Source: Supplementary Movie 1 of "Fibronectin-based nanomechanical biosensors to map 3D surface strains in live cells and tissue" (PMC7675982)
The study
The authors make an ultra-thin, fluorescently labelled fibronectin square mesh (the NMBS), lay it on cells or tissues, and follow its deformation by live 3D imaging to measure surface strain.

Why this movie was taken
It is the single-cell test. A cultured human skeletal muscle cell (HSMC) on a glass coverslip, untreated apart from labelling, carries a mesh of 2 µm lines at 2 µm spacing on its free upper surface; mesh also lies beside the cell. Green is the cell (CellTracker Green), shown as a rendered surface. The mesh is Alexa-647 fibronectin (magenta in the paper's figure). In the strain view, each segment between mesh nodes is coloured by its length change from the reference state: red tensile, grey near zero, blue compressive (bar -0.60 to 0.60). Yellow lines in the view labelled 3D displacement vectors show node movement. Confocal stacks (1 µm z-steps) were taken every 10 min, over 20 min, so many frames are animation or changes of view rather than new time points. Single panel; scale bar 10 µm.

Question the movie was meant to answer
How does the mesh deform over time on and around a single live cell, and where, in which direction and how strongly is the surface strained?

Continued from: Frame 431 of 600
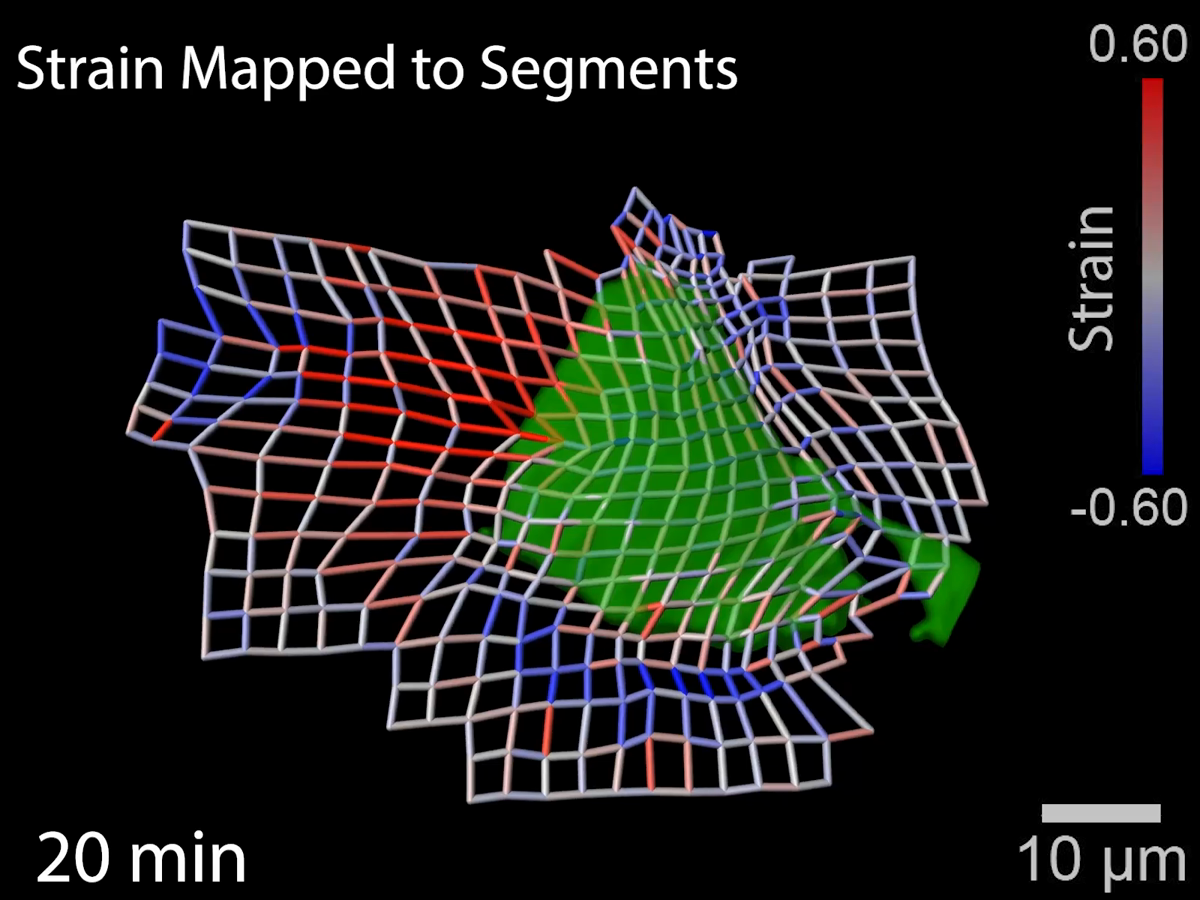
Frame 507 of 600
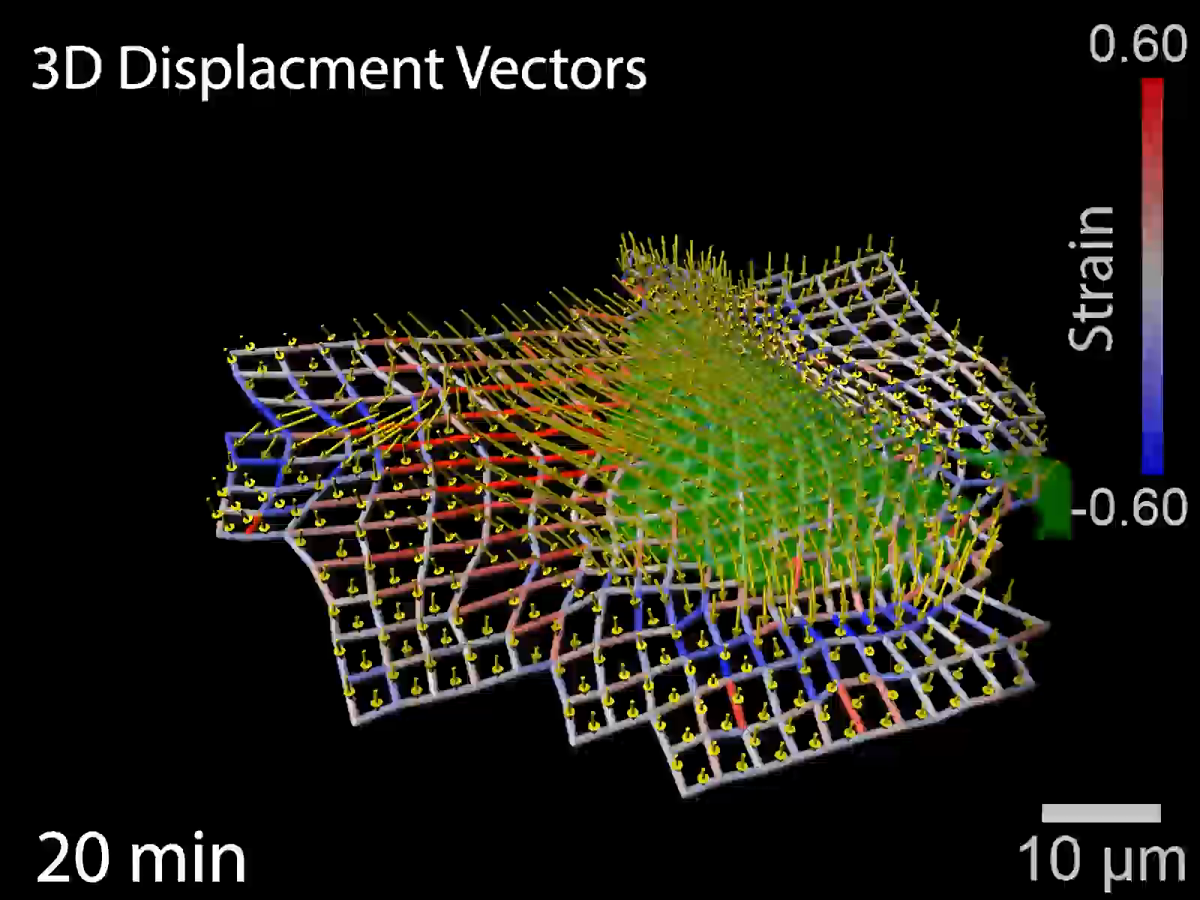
The cell does not change further: the clock stays at 20 min while the view tilts and turns. The displacement vectors now show how the strain arose. At the former tip of the narrow arm, arrowheads point away from the cell and fibronectin nodes have moved outward by up to about 5 µm, roughly one repeat of the mesh. Matrix drawn inward before 0 min probably recoiled when the arm's adhesions let go, compressing the lines beyond it. I therefore gave too much weight to inward hauling as the cause of the axial tension; part of it comes from this outward recoil.

Nearer and over the body, long, nearly parallel vectors suggest that the fibronectin sheet was carried away from the arm and downward, probably with the contracting cortex and a sinking cell surface. Neighbouring nodes moving together explains large displacement with modest strain. Along the vacated lower margin, outward recoil or settling onto the glass could shorten segments. Small, similar downward arrows far out on the glass are more likely focal drift than cell pull.

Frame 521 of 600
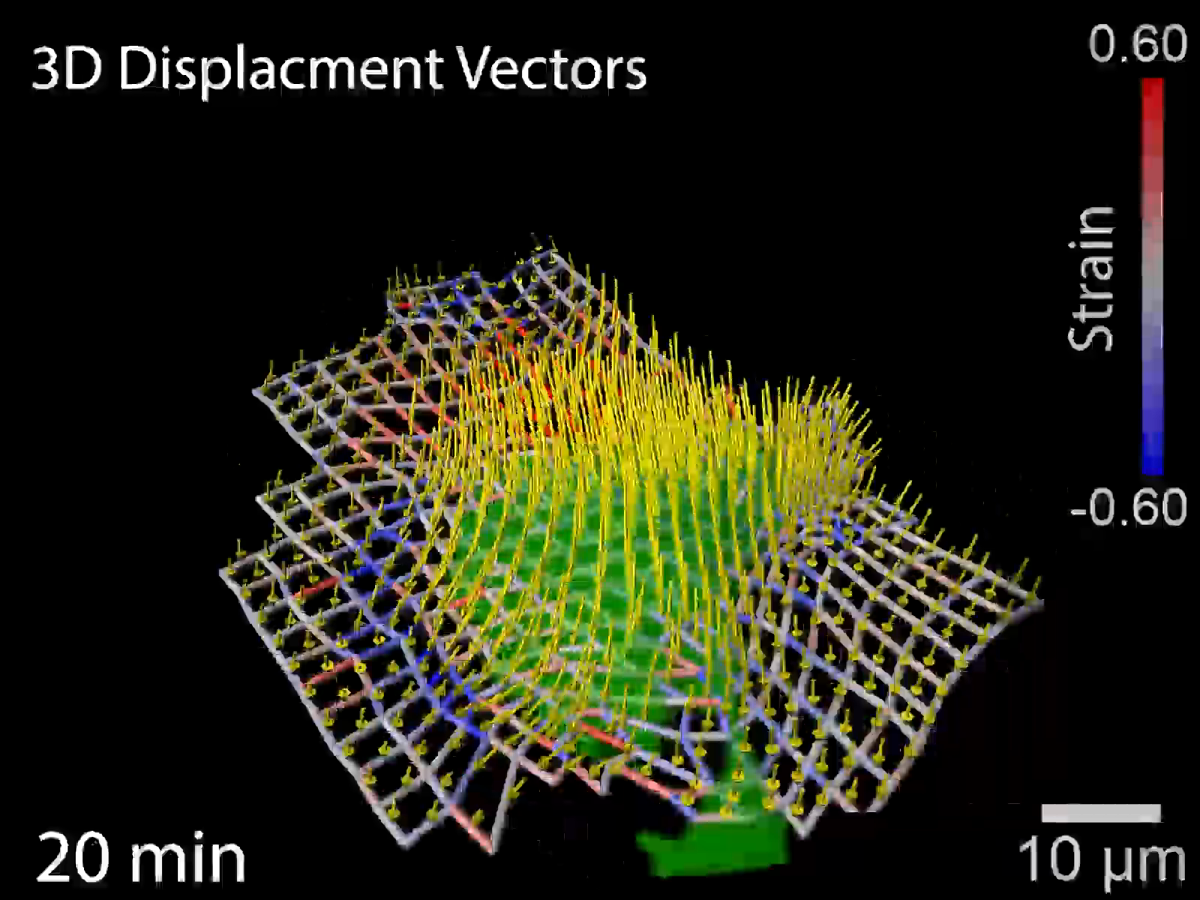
The cell does not change: the clock stays at 20 min while the view turns until the broad arm faces us. The new angle shows where the contracting cell took its fibronectin. Vectors over the body swing round with the cell as the view turns, so much of their length is movement along the surface and only part is sinking. Nodes travelled together away from the withdrawn narrow arm and toward the broad arm, but those near its neck barely moved. This fits a cortex shortening toward an end still held, probably by adhesions, with integrins carrying the matrix along.

Displacement therefore falls off toward the anchored side, which would shorten some segments there; those near the neck actually read mixed, perhaps because the grid is broken. Along the lower margin, nodes instead moved outward and down beside compressive lines, supporting recoil or settling over inward gathering. The small arrows on the glass run roughly parallel, as drift would make them, though those on the shoulder's outer sheet look somewhat longer than those beyond the lower margin, which drift alone does not explain.

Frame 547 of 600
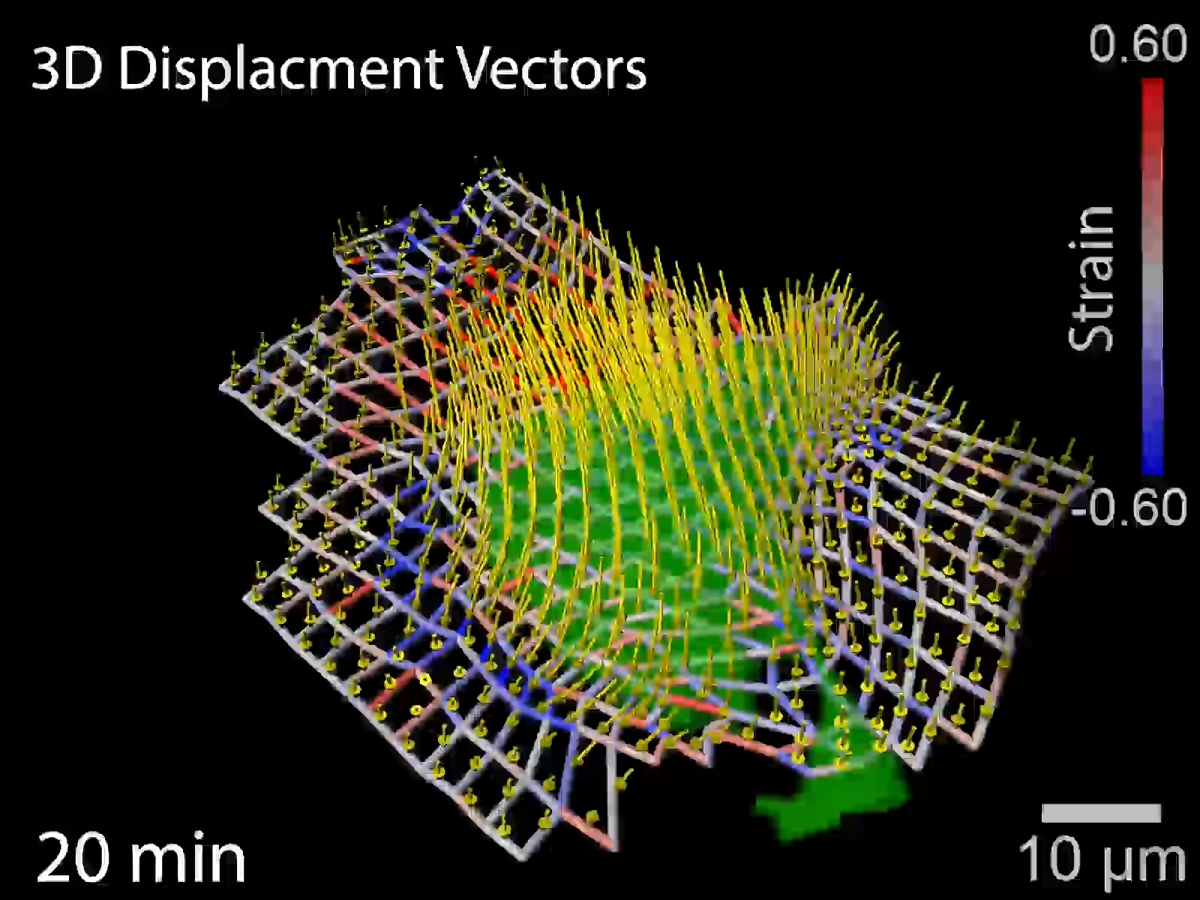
The cell does not change: the clock stays at 20 min while the view rocks one way and back. From these angles CellTracker shows a thin neck still joining the body to the broad arm's end, so the contracting cell has not visibly severed that anchored end.

The turn also shows how abruptly the cell's influence falls off at the shoulder. Fibronectin nodes on the body carry long vectors, whereas those a few mesh spacings out on the glass have short arrows, about 2 µm there against about 1 µm beyond the lower margin. The outer sheet therefore was not towed far: most of this movement is probably drift, and the excess at the shoulder could be slight tow or sample tilt. My suggestion that the cortex would pull it mainly from the shoulder finds at most weak support. Glass attachment probably holds it, while lines at the margin absorb the mismatch. Compressive segments gather where the upper lobe withdrew, as expected if matrix slackened or its slope flattened as the cell surface sank. Sliding along the margin could also skew pores, which segment length alone reports poorly.

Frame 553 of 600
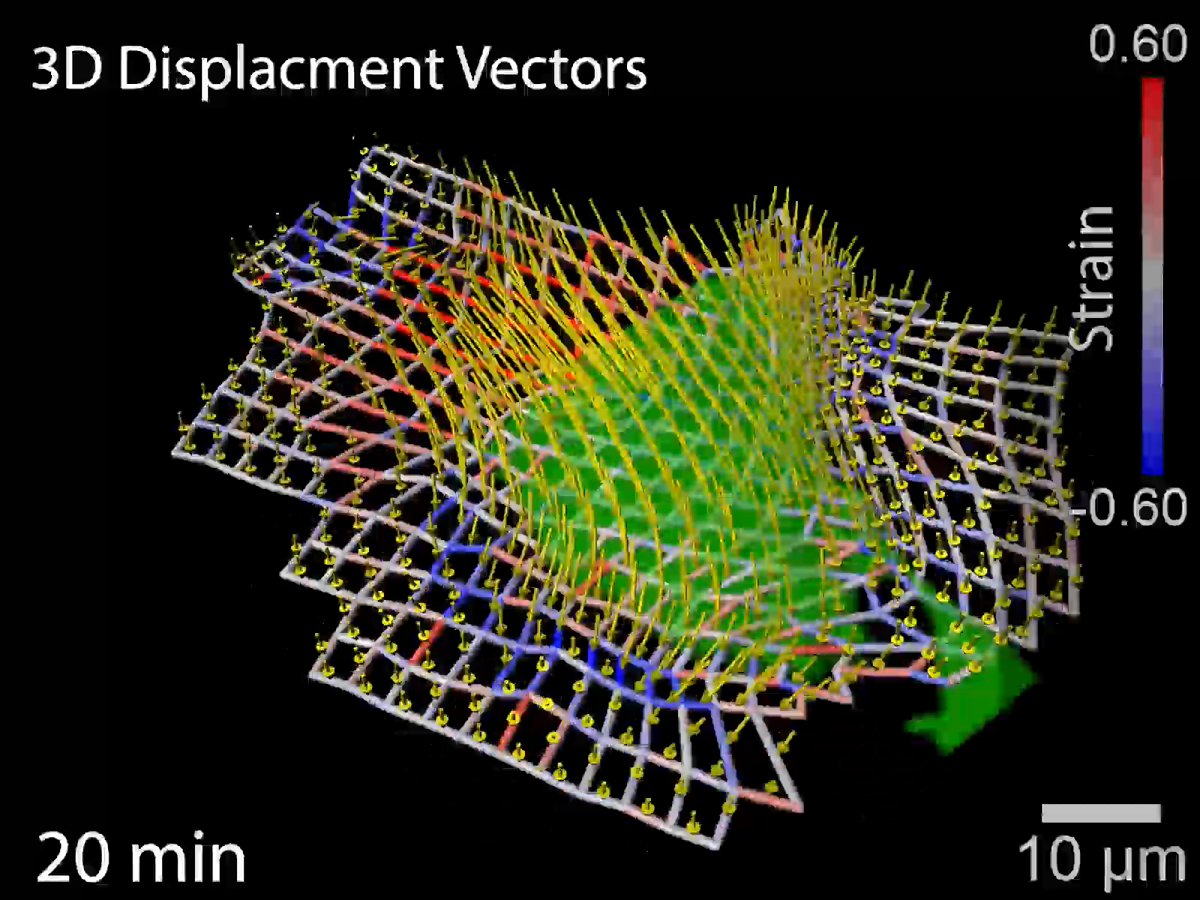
The cell does not change: the clock stays at 20 min and cell and matrix only turn together.

The turn brings the former narrow arm alongside the opposite margin, which helps explain why their strains differ in sign. Across the vacated arm, vectors shrink from long on the body to short on the outer glass, and the lines spanning that drop are the tensile ones, fading over several spacings to either side. The contracting cortex probably carried its fibronectin away while glass-bound matrix stayed, with tip recoil adding to the separation. Along the lower margin, nodes moved toward nearly stationary outer matrix, so many connecting lines shorten and form a narrow compressive band. A few tensile segments lie beside it, perhaps where strands are broken or load is shared unevenly. The broad arm's neck is partly hidden here, so its apparent gap is not evidence of severing.

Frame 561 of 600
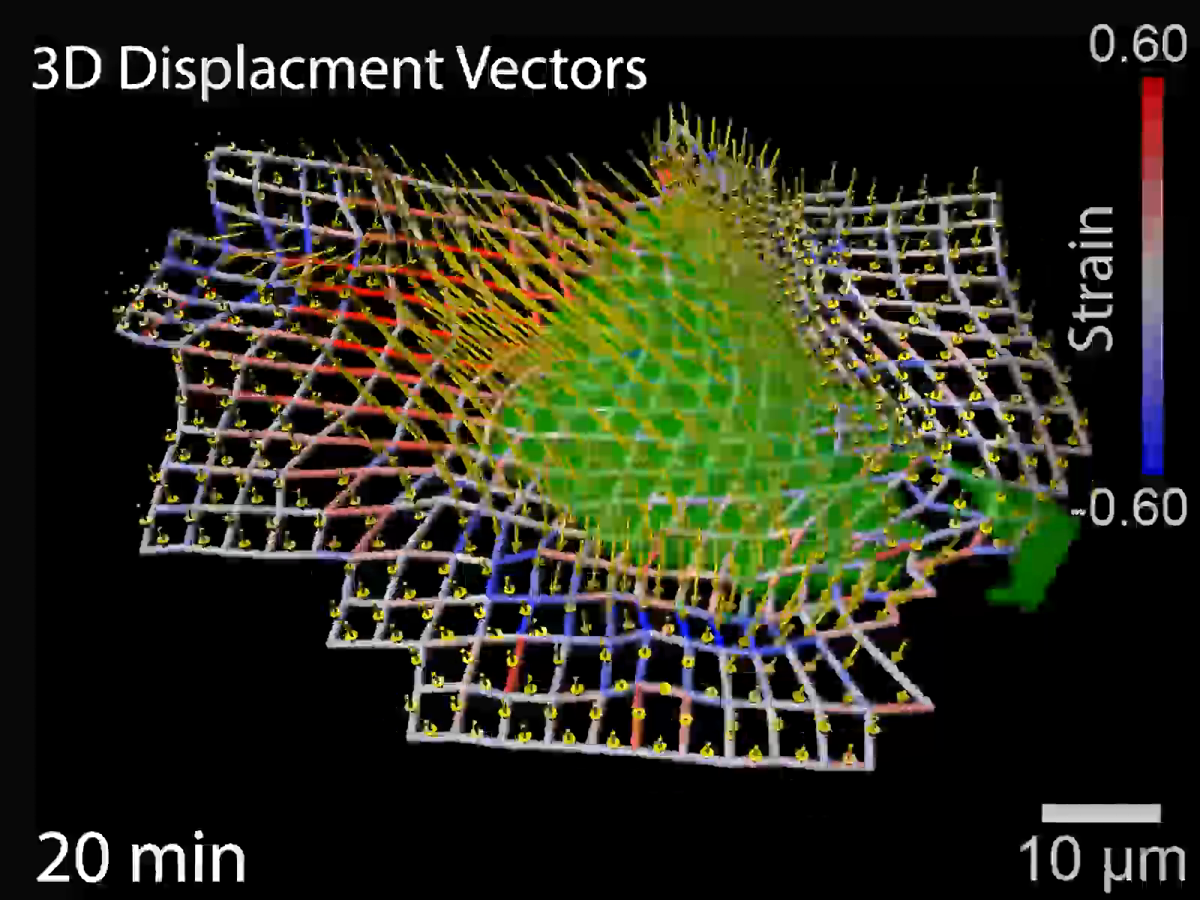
The cell does not change: the clock stays at 20 min while cell and matrix turn together. A thin strip of CellTracker again joins the body to the broad arm's end, so the gap in the last view was indeed concealment.

The lower margin, now facing us, shows more than a simple inward or outward shift. Near the broad arm, some fibronectin segments running along the margin are compressive, as well as those crossing it. Outward recoil or settling alone would not readily shorten lines along the edge, so a contracting cortex may also have gathered its matrix there; my earlier preference for recoil or settling over gathering was too strong.

Farther out, at least one line is compressive near the cell and tensile in its next segment. That pairing would follow if the node between them shifted toward the cell, or was misplaced in tracing, so these isolated tensile segments need not mean broad pulling on the outer sheet, whose border stays near neutral.

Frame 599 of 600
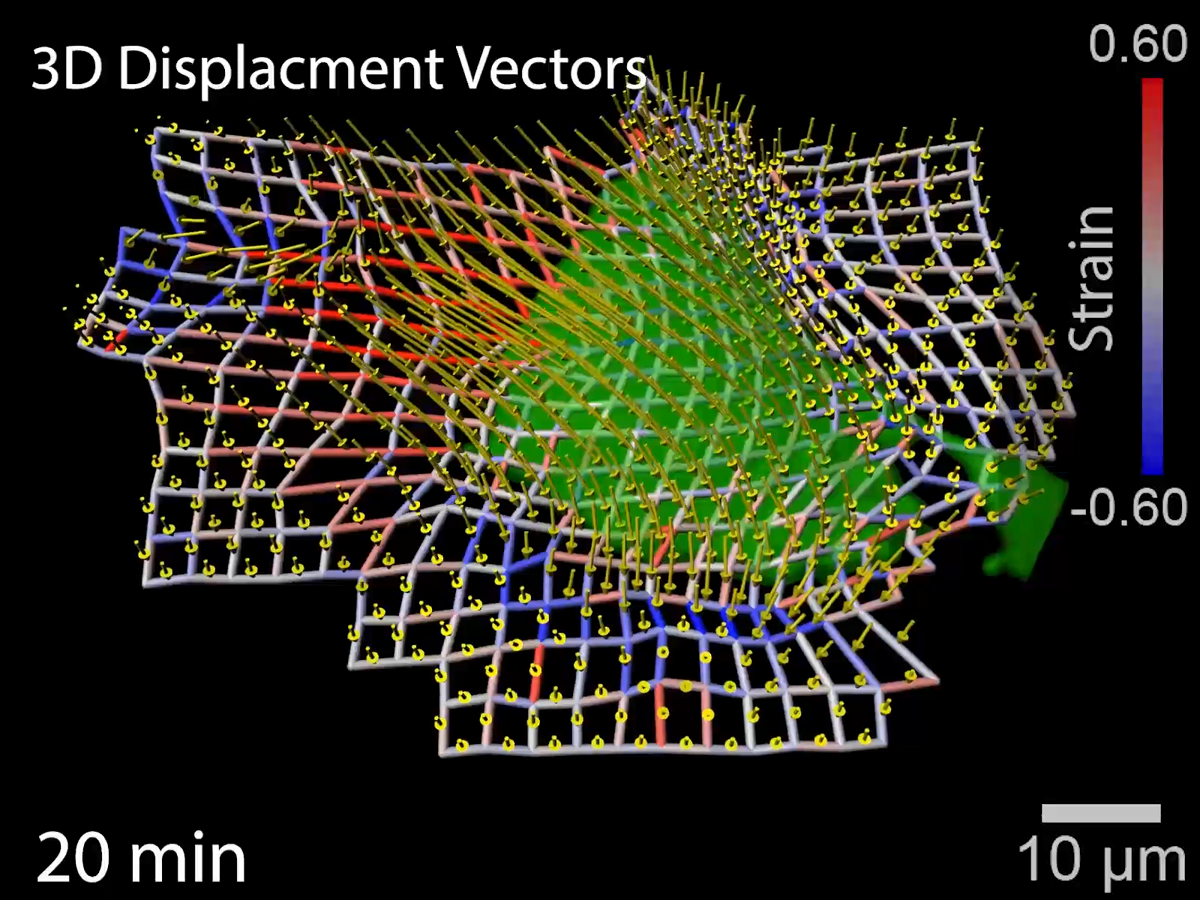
The cell does not change: the clock stays at 20 min while the view swings and returns, so the strain map is a final state, not relaxation or recovery.

This clearer view refines the lower margin. The strongest compression lies in short fibronectin segments crossing the edge, where vectors point outward and down; segments along it are mostly weaker. Outward recoil or settling therefore probably dominates there, with gathering contributing less than I last suggested. Vectors on the shoulder's outer sheet again look longer than many on the other outer sheets; slight tow, sample tilt or perspective could explain that.

Overall, strain peaks where the narrow arm withdrew: tensile along its axis, compressive beyond its former tip and along the vacated margin. The body's matrix moves far but strains modestly. Detachment with actomyosin contraction remains the likely cause, although neither adhesions nor myosin was imaged, and strain is not force.

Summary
At 0 min the muscle cell is spread and carries fibronectin over its free surface and onto the surrounding glass. That matrix already converges on the narrow arm, possibly from earlier pulling, though draping or transfer could also distort it. By 10 min the cell has withdrawn this arm by about 20 µm and lost about a quarter of its projected area. By 20 min it has rounded further, to under half its starting area, leaving its upper lobe and lower margin, while a thin neck still joins it to the end of the broad arm. The source lists this as strain during migration, but no margin visibly advances, so what the frames show is retraction. Fibronectin on the body moved away from the lost arm toward the broad arm, and matrix farther out on the glass moved only 1–2 µm, probably mostly drift. The mismatch stretched lines across the vacated arm and shortened others beyond its tip and along the lower margin. Adhesion release with actomyosin contraction, passed to fibronectin by integrins, is the likely mechanism, but none of these was imaged. Most other frames show the same cell from new viewpoints.

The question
The movie answers it partly. Location and sign are clear at 20 min (frames 507 and 599), and frame 431 covers the sequence. Tension lies mainly along the narrow arm's axis, with many segments near +0.60; much of it is present by 10 min and it widens by 20 min. Compression, locally near -0.60, lies beyond the former tip and in lines crossing the lower margin, the latter developing mainly after 10 min. Body nodes move far but together, so strain there looks modest, though CellTracker tints those segments. Outer glass-bound matrix is mostly near zero. Values at the bar's limits may be underestimates. The first mesh view labelled 20 min (frames 72–123) shows the cell and lattice of the later 10 min strain map, so one label is probably wrong and the timing rests on the strain sequence. With three time points, an apparently neutral 0 min reference (frame 255) and untraced regions, fast dynamics, prestrain and force remain unresolved.

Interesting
1. Nodes beyond the narrow arm's tip moved outward by up to about 5 µm, opposite to the retreating cell. The matrix may have stored tension and recoiled on release. I am moderately confident. Cutting the arm by laser, with and without myosin inhibition, and comparing with a cell-free reference mesh would test this.

2. The cell lost one arm quickly but kept the other's end through a thinning neck. Adhesion strength may differ between the arms, though the broad tip is cut off by the imaged volume. I am confident of the asymmetry, but not its cause. Imaging paxillin and actin over a wider field at shorter intervals would test this; varying the light dose would check for phototoxic retraction.

3. Fibronectin on the body travelled largely as a sheet. It may be riding a contracting cortex, or sliding and settling as the cell shrinks. I am moderately confident of the movement, less of the coupling. Tracking cortical actin alongside the mesh while blocking integrins would separate these.

